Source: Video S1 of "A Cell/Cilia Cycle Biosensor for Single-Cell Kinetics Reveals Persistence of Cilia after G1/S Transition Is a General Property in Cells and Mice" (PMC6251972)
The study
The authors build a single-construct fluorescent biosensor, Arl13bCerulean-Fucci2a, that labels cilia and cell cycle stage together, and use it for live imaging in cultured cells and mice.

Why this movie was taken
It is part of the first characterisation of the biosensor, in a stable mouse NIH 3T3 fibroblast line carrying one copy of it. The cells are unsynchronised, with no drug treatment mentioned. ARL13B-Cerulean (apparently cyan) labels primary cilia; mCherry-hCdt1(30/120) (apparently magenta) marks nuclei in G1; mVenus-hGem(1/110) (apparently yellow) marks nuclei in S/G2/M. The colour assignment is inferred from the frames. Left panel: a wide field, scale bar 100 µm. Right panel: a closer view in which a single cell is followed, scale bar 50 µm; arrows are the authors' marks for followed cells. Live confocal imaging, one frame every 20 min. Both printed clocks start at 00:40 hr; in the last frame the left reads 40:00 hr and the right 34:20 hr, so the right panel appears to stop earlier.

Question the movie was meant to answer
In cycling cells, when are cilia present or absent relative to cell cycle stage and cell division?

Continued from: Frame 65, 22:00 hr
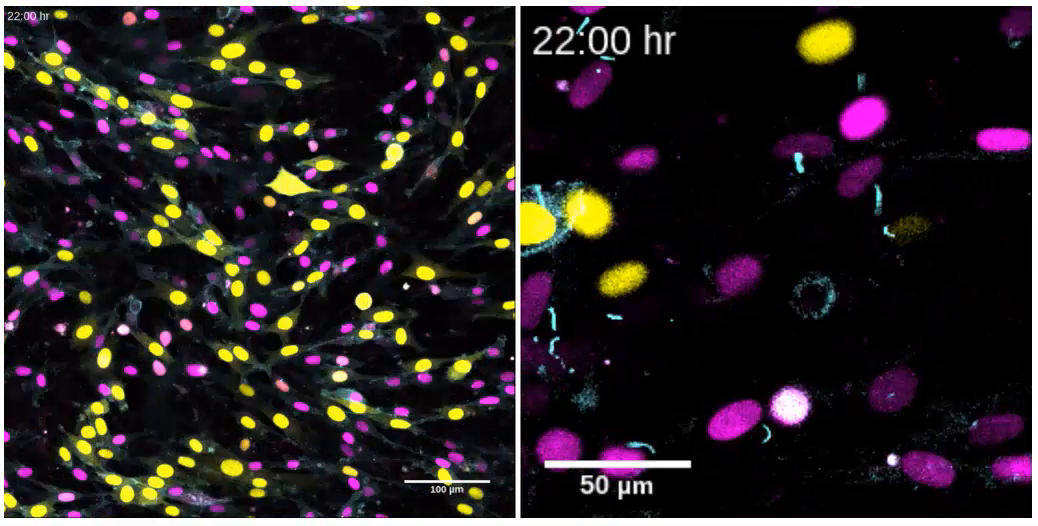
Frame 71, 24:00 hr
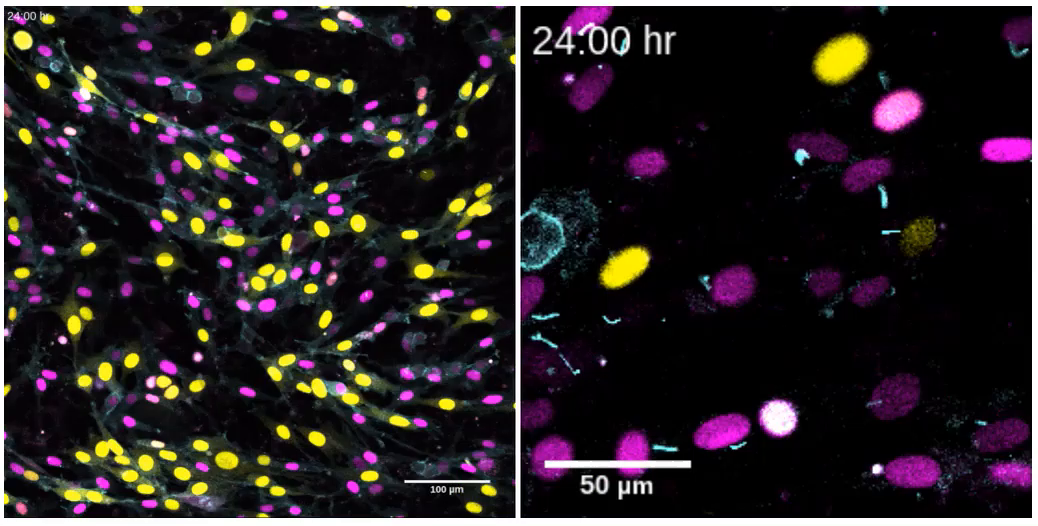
The central cell's mitosis now resolves into two G1 daughters. Faint hCdt1 appears on either side of the ARL13B line by about 22:40, an hour after hGem was lost, and by 23:40–24:00 two small hCdt1 nuclei lie side by side, as expected once APC/C keeps hGem low and hCdt1 accumulates. The line between them is therefore more likely the daughters' membranes in contact, seen edge-on, than a cilium. A small ARL13B spot sits at the outer end of the more elongated nucleus from about 23:00; it could be an inherited ciliary remnant, an early ciliary membrane or a surface fragment. I see no definite regrown rod yet.

The left-hand hGem cell repeats the sequence. Its rod, still projecting at 22:00, merges with bright surface ARL13B by 22:20–22:40. hGem is still nuclear at 22:40, fills an ARL13B-outlined sphere without a visible rod at 23:00, and is gone by 23:20, with two outlined rounded cells at 23:40. Its neighbour turns dim and diffuse at 23:20 and disappears by 23:40; it may also have divided or left focus.

The upper hCdt1-rich nucleus gains hGem by 24:00 while a short ARL13B rod remains nearby, probably another ciliated G1/S transition, though the adjacent hGem cell could own the rod.

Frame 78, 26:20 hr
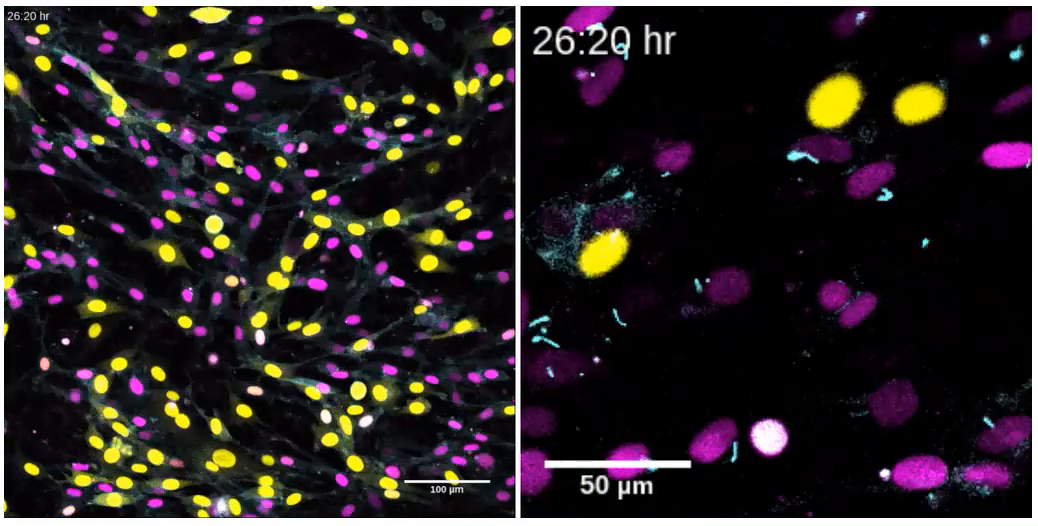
The dim hGem cell to the right of the central daughters probably enters mitosis with its cilium still present. An ARL13B rod touches its intact nucleus through 25:20. At 25:40 hGem becomes a faint smear with the rod across it, and by 26:20 only a compact ARL13B spot remains nearby. That fits nuclear envelope breakdown followed by hGem destruction, with the spot a shortened, shed or inherited remnant. No rounding or daughters are resolved, however, so drift out of focus remains possible.

The central daughters gain hCdt1 as G1 proceeds but show no definite rod more than four hours after hGem was lost. The spot at the elongated daughter's outer end stays through 25:00, when it is brightest, and is gone by 25:20, so if it was a remnant or an early cilium it did not last, or it left focus. The thin line between the daughters is probably their apposed membranes. The left-hand mitotic products flatten, and faint hCdt1 appears from 25:20–25:40. Compact ARL13B marks near them by 26:20 could be early cilium regrowth, though one overlies the adjacent hGem nucleus.

The upper double-positive nucleus loses visible hCdt1 by 25:20, completing its switch into S phase, but no rod can be assigned to it.

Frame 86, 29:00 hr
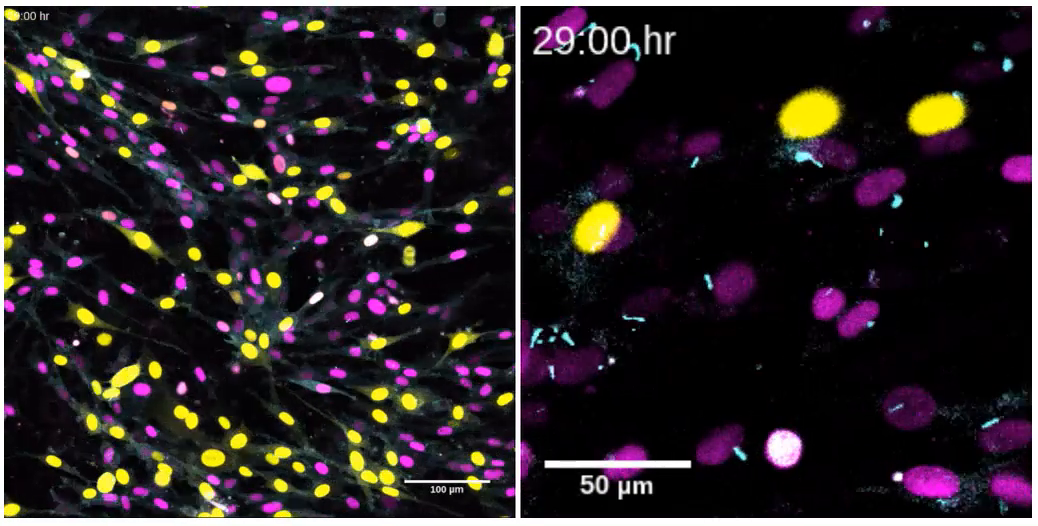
The central daughters are probably rebuilding cilia, about six to seven hours after their mother lost hGem. On the rounder hCdt1 nucleus a faint ARL13B mark holds the same place at the outer edge from about 27:20 and strengthens through 28:40 to become a short bar by 29:00. On its elongated sister only diffuse speckle is seen until 28:40; at 29:00 a bright compact spot sits at its edge. This would fit a mother centriole docking again in each G1 cell, but the sister's single frame is not enough to establish it.

The probable mitosis to their right leaves ARL13B without a visible nucleus. The spot becomes a thin rod at 26:40, so its earlier compactness was not lasting shortening. It is small again by 27:20, and two separate pieces are present from 28:00 to 29:00. These could be an inherited remnant plus a new cilium, two daughter cilia, or shed fragments; no hCdt1-positive daughters are resolved to decide.

The upper-right S/G2 nucleus gains a persistent compact ARL13B mark from about 27:40, and the left hGem nucleus keeps an overlying bar, further supporting S/G2 cilia, although a G1 nucleus lies beneath the latter.

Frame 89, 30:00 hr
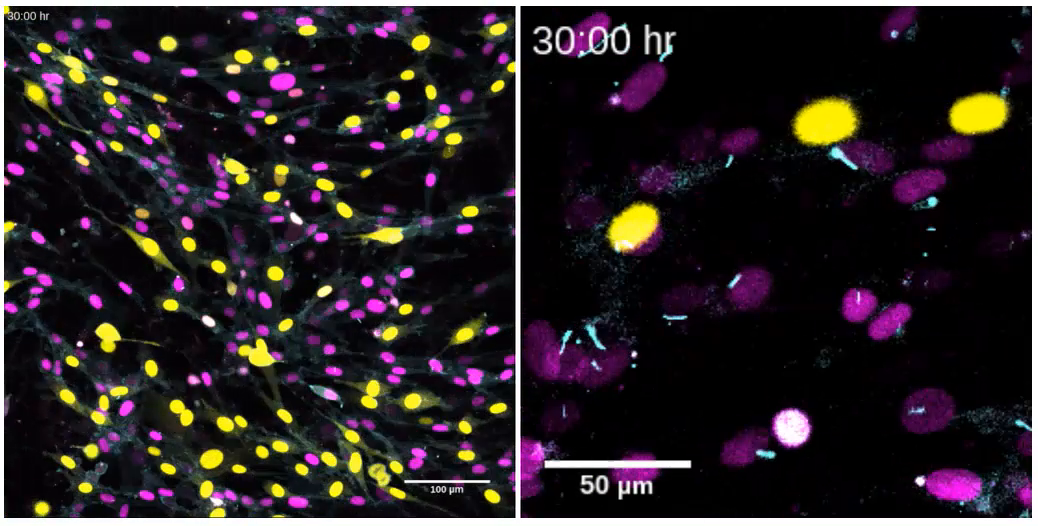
One central daughter has now very probably rebuilt a cilium, about eight hours after its mother lost hGem. ARL13B over the more rounded hCdt1 nucleus sharpens into a bar by 29:20 and swings to a clear short rod by 30:00, as a cilium pivoting on a docked basal body would. The sister's mark stays at the same nuclear edge, becoming more diffuse by 29:40–30:00, so it may be a cilium turning or at an earlier stage of assembly. In cultured cells elsewhere, the daughter inheriting the older mother centriole usually ciliates first (PMC3491994); that may explain the difference, though focus could too.

To their right, two faint hCdt1 nuclei emerge, consistent with G1 daughters of the probable mitosis near 25:40. The two small ARL13B pieces shift relative to both nuclei, leaving cilium or shed fragment unresolved.

The S/G2 nuclei keep their ARL13B marks. In the wide field, a dim hGem pair at 29:00 becomes hGem-negative by 29:20, fitting mitotic exit.

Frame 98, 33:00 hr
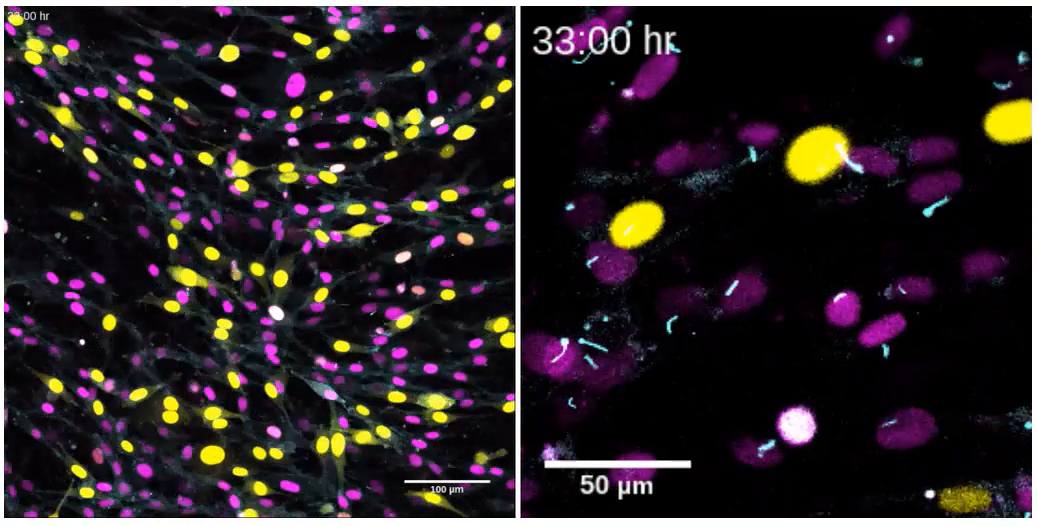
Both central daughters have now rebuilt cilia while still in G1. The first keeps its ARL13B rod, which swings to its nucleus's upper edge and lengthens. Its sister's ARL13B mark, held at the same edge since 29:00, stands clear of the nucleus as a short projection from 30:20 and persists through 33:00, about eleven hours after their mother lost hGem. The sister's cilium appears about an hour or so after the first faint mark on the rounder daughter, which would fit unequal inheritance of the older mother centriole, though focus could contribute.

The faint G1 pair to their right gains hCdt1, and thin ARL13B beside the nearer nucleus from about 31:00 is probably a regrowing cilium.

As the left S/G2 nucleus separates from an underlying G1 nucleus, a bar stays over it while another rod lies beside the G1 cell, strengthening its ownership of a cilium.

A lower-right G1 nucleus crosses into S phase: hGem appears around 31:20 and dominates by 32:40, as hCdt1 is destroyed. No definite rod is resolved there.

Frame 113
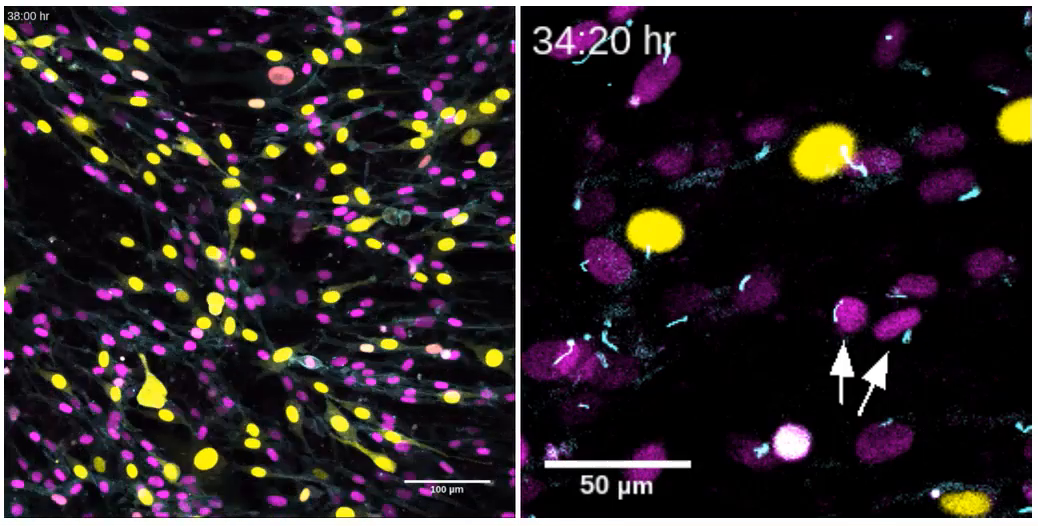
Both central daughters remain in G1 with their cilia, closing the cycle followed in the closer view: their mother kept an ARL13B signal through S/G2, lost it around mitosis, and the daughters built new cilia. At 34:20, where this view stops and the authors' arrows mark the pair, one carries a curved rod along its nucleus's outer side and its sister a short rod at its lower edge. The left S/G2 cell's rod shifts from over its nucleus to project below it, more probably its own cilium pivoting than resorption.

The wide field keeps cycling. A central double-positive nucleus becomes hGem-dominated by about 35:20, and an unusually large G1 nucleus, possibly polyploid, gains hGem by 38:00. A cell filled with hGem at 34:00 is an hGem-negative, ARL13B-outlined shape by 34:40; another rounded at 37:20 is an outlined pair by 38:00, fitting APC/C-driven destruction at mitotic exit.

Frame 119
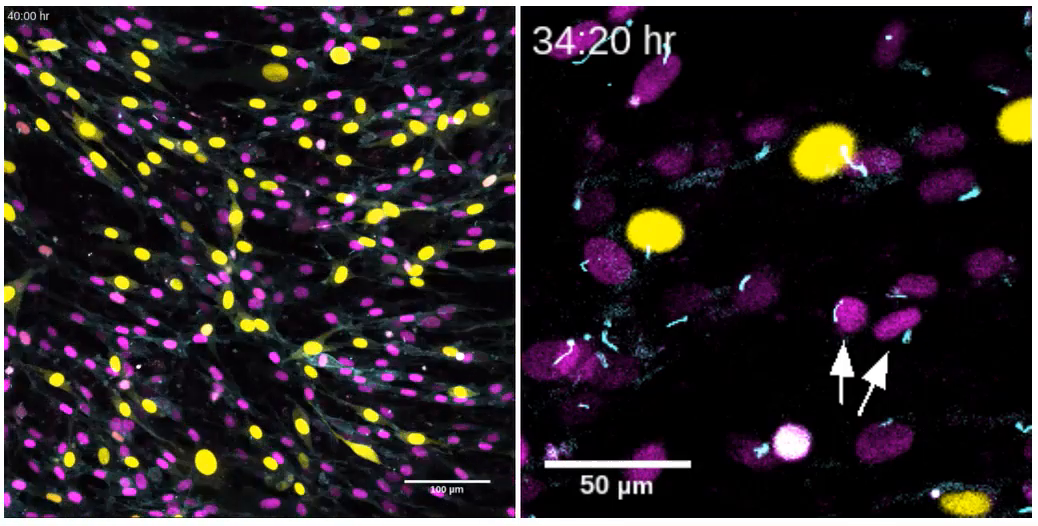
The wide-field cells keep dividing and entering S phase; the closer view is held at 34:20, so nothing new is learned about its cilia. A large hGem-filled cell draws in toward a sphere by 38:20 while keeping a long process, then loses hGem by 38:40, leaving faint ARL13B outlines. Another sphere at 39:00 is a dim hGem pair at 39:20 and an ARL13B-outlined pair by 39:40, so division precedes complete reporter loss, again fitting APC/C-driven destruction at mitotic exit.

The unusually large nucleus loses visible hCdt1 by about 39:00 but keeps hGem, so this possibly polyploid cell has probably entered another S phase. A small central double-positive nucleus makes the same switch by 40:00.

A spindle-shaped cell near the lower right holds hGem throughout its body for about two hours without rounding. Cytoplasmic hGem alone is therefore weaker evidence for nuclear envelope breakdown than I implied; rapid rounding and loss are needed too.

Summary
In these fibroblasts, one centriole pair alternates between building a cilium and serving the spindle. hCdt1 reports G1, hGem reports S/G2/M, and ARL13B reports the cilium. The central cell began in G1 with a short ARL13B rod. hGem appeared about 04:20, and hCdt1 was no longer visible by about 07:00, as expected from SCF-Skp2 activity. ARL13B stayed with its nucleus, pivoting and repeatedly returning to rod length, and was still a bar of about 5 µm at 20:00 and a spot at 20:40. hGem filled the cell at 21:00, probably marking nuclear envelope breakdown; the cell was two-lobed at 21:20, and hGem was gone by 21:40, fitting APC/C-driven destruction. No rod was present from 21:00. Faint hCdt1 marked two daughters from 22:40. The rounder one had a strengthening ARL13B mark from about 27:20 and a convincing rod by 29:20–30:00; its sister had a persistent mark from 29:00, and both were ciliated at 34:20. Elsewhere, cells entered S phase and divided through 40:00. Release of the centrioles for the spindle is inferred, since no marker shows them.

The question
Cilia are present in G1, survive S-phase entry and persist through most of S/G2. They disappear around mitotic entry and return in G1 daughters roughly six to eight hours after hGem loss. The movie answers this clearly for the central cell (05:20–20:40 retention, 21:00 loss, 27:20–30:00 return) and partly for the population. Two left-hand hGem cells carry separate rods (13:00–16:20, 21:00–21:20), and one rod still projects at 22:00, an hour before its cell fills with hGem. A dim hGem cell may keep ARL13B as its hGem collapses at 25:40, so loss may not always precede breakdown. ARL13B stays visible through bright hGem, so the central cell's rod was lost or left focus within 20 min of 20:40. Most of its length was kept until then. In other mammalian cells, serum-induced loss is mostly rapid whole-cilium shedding (PMC6699714), but 20-min sampling cannot separate shedding from fast resorption or internalisation.

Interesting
The hGem-only share of singly labelled wide-field nuclei falls from about 70% at 00:40 to 26% at 08:40, then recovers to about 50% by 16:40. This suggests partial synchrony, perhaps from plating or feeding, despite no deliberate synchronisation. I am moderately confident; tracking nuclei across several fields would test it.

The central cell's cilium looks longer late in S/G2 (about 5 µm in projection, 14:20–20:20) than in early S (about 3.5–4 µm). It may grow until shortly before mitosis. Tilt limits confidence; 3D length over many cells would test it.

The sisters' ARL13B returned at slightly different times, and the later one had carried a transient spot from about 23:00 to 25:00. Unequal inheritance of the older mother centriole or of a ciliary remnant could explain it. My confidence is low from one pair; a centriole-age marker with faster z-stacks over many pairs would test it.

In the closer view, resolvable rods roughly double between 00:40 and 34:20, mostly beside hCdt1 nuclei, while the wide-field hGem share falls to about 35% as nuclei become more numerous. Crowding or serum depletion may be prolonging G1 or pushing cells toward quiescence. Focus may contribute and the cause is a guess; varying density and serum separately, with a quiescence marker, would test it.

